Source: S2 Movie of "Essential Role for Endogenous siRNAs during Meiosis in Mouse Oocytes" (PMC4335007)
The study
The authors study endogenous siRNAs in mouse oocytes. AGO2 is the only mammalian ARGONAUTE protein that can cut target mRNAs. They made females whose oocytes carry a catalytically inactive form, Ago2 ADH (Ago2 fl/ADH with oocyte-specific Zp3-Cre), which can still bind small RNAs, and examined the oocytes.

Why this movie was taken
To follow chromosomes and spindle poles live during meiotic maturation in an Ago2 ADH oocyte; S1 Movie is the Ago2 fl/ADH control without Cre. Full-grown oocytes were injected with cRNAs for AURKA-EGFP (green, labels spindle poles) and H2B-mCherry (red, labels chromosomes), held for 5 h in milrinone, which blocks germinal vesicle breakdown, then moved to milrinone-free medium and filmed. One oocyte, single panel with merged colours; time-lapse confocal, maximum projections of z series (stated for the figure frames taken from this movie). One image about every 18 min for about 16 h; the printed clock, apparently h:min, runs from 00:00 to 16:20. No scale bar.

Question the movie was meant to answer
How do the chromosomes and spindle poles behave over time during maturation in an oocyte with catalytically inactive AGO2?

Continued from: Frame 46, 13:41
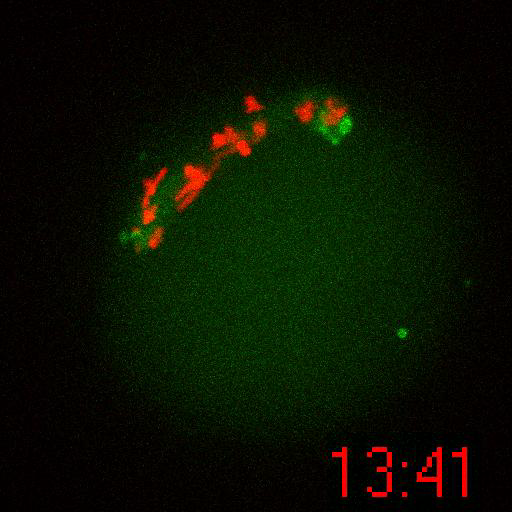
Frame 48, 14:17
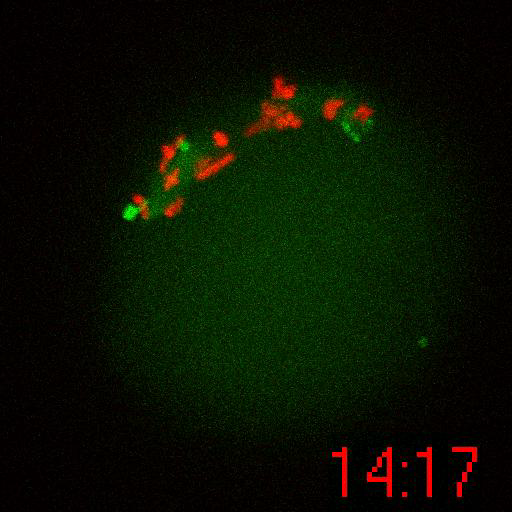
The oocyte is losing the chromatin link between the two halves of its scattered chromosomes, still without orderly anaphase. At 13:59 the H2B-mCherry strand is thicker and joins a rounded body to the opposite group, which strengthens my stretched-bivalent reading. By 14:17 a gap separates that body from a tapering tail left on the group. Homologues may have come apart, but overlapping chromosomes sliding apart or tilting would look similar. Pole separation grows only about 5%, and rods and polar chromosomes elsewhere stay scattered, so any separation is probably local.

AURKA-EGFP is also redistributing. At the previously fragmented pole, a compact bright body appears within the last interval beside two small chromosomes, and another focus strengthens along the cortical flank. MTOCs may be re-clustering there, off the main axis as well as at the pole. Because the opposite pole and the distant cytoplasmic focus dim together, a depth change may contribute.

About 12.3 h after probable nuclear breakdown, no polar body is visible.

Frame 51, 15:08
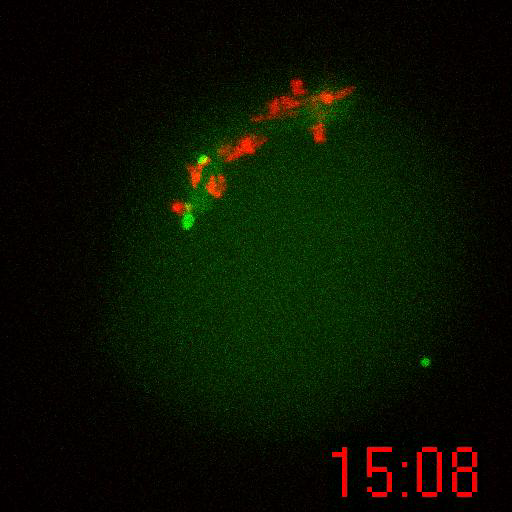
The oocyte is still in a disorganized meiosis I, and its two chromosome groups are not drawing apart. The tapering tail left by the broken link resolves by 14:50 into a slender rod parallel to the axis, while the rounded body joins a neighbouring stretched rod. Their ends now overlap along the axis, with only a sideways gap. I should therefore weaken the homologue-separation reading at 14:17: two stretched bivalents sliding or tilting past each other is at least as likely.

The poles look increasingly unequal, but part of the array has probably tilted out of the imaged depth: visible chromatin falls by about a seventh from 14:17, and the distant cytoplasmic focus is missing at 14:50. The weaker pole's AURKA-marked foci fade from 14:35 to haze with chromosomes radiating around it, which could thus be depth loss as easily as MTOC dispersal. The other pole keeps its compact body, and the off-axis focus becomes sharper, supporting re-clustering and perhaps an extra pole.

The spacing of these two foci and of the main poles both shrinks by roughly a quarter, suggesting tilt more than spindle collapse. About 13 h after probable nuclear breakdown, no polar body is visible.

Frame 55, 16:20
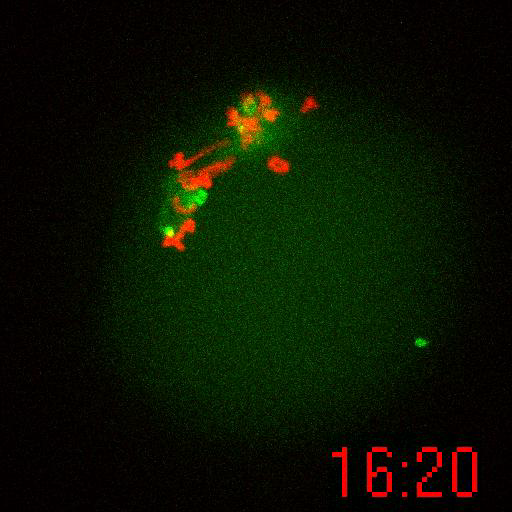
The oocyte ends the movie still in meiosis I, its chromosomes divided unequally around disorganized poles rather than segregated. At the weaker pole, bivalents draw in from 15:44 and by 16:20 form a rosette around AURKA-marked haze and newly distinct foci, so this pole still has microtubule-organizing activity, probably holding them by one-sided attachments. Visible chromatin recovers by a third over the same time, so the array has rolled back into the imaged depth and the pole had not simply dispersed. Two chromosome bodies stay outside the rosette; one shows an open ring, and a cross-shaped body sits at the other pole. Both shapes fit bivalents still joined by chiasmata, arguing against general homologue separation. A body near the midzone trails a thin strand toward the rosette, suggesting that opposed pulling persists.

The opposite pole's two AURKA foci close together by 15:44, then separate in a changed arrangement. Rolling probably contributes, since the distant focus turns the same way, so a stable extra pole is unproven. The two poles end closer in projection than at 15:08; spindle shortening and tilt cannot be separated.

About 14.3 h after probable nuclear breakdown, no plate, anaphase or polar body has appeared, whereas the control oocyte in S1 Movie reached anaphase about 10 h after condensing its chromosomes. Checkpoint arrest is plausible, and altered transcripts after loss of slicing may underlie it, but one oocyte of each kind cannot establish cause.

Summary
A mouse oocyte builds its meiosis I spindle without centrioles: MTOCs gather into two poles, and balanced microtubule pulling should align bivalents before anaphase. At 00:00, this oocyte, whose AGO2 cannot slice, held its chromatin in an apparently intact germinal vesicle. It resumed meiosis: AURKA-EGFP filled the nuclear area between 01:30 and 02:06, when the chromosomes condensed. AURKA-marked MTOCs then multiplied among bivalents that spread into an unusually long array, and by 04:38 they had sorted into two unequal poles. The poles stayed about 0.6 of a cell diameter apart for about six hours. Many bivalents stretched along the axis, suggesting opposed pulling, but others approached and left the poles, and no full plate formed. Some were recovered by 10:23, but by 12:11 one capped the outer side of a pole and others clustered at the opposite one. By 16:20, chromosomes lay unequally around disorganized poles, several in a rosette. No orderly anaphase or polar body appeared, so the oocyte probably remained in meiosis I.

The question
The movie answers the descriptive question clearly for this one oocyte. Its chromosomes condense and are drawn between two poles, but never form a full metaphase plate; bivalents sit near the poles at 04:38 and 06:46, and scattering is worse at 12:11 and 16:20. Its poles become bipolar by 04:38, then repeatedly focus and loosen. Imaging changed at 04:38, and parts of the array left the imaged depth around 11:35 and 14:50 to 15:26, so apparent pole fading then is weak evidence, but the absence of a plate is not affected. In S1, the control oocyte keeps its chromosomes in a compact ball, forms a plate, reaches anaphase at 10:38 and then makes a polar body and a second spindle. In S3, another Ago2 ADH oocyte gathers most chromosomes centrally, yet keeps some at both poles and does not divide by 16:20. The contrast supports a link to lost slicing, but two mutant oocytes and one control give no frequency, and small RNAs, transcripts, microtubules and kinetochores are not shown.

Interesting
First, the spindle is about twice as long as the control's metaphase spindle, relative to cell size, and the array is already stretched at 03:54. Too much outward sliding could hinder alignment: raising the motor HSET in mouse oocytes makes early, very long spindles and disrupts alignment [PMC5797964]. I am fairly sure of the length, but not of the cause. Partial KIF11 inhibition, with tubulin labelled, would test it.

Second, bivalents leave the poles and return (07:04 to 10:23) while pole separation holds. This could mean that attachments are corrected but balanced ones are not stabilized. I am moderately sure of the movements and less sure of the cause. Kinetochore tracking in 3D, cold-stable microtubule staining and graded AURKA inhibition would test it.

Third, chromosomes stay scattered for about 14 h after probable nuclear breakdown without anaphase. Checkpoint arrest is plausible; several tensionless kinetochores are thought to be needed for it in oocytes [PMC3898714], and many bivalents are misplaced here. Weak CDK1 or APC/C activity, or imaging damage, could also delay it, though the control filmed in the same way divided. Kinetochore MAD2, a cyclin B1 or securin reporter, and MPS1 inhibition with reversine would separate these. The AURKA focus left in the cytoplasm is not specific to the mutant, since the control keeps one to 16:20 as well.

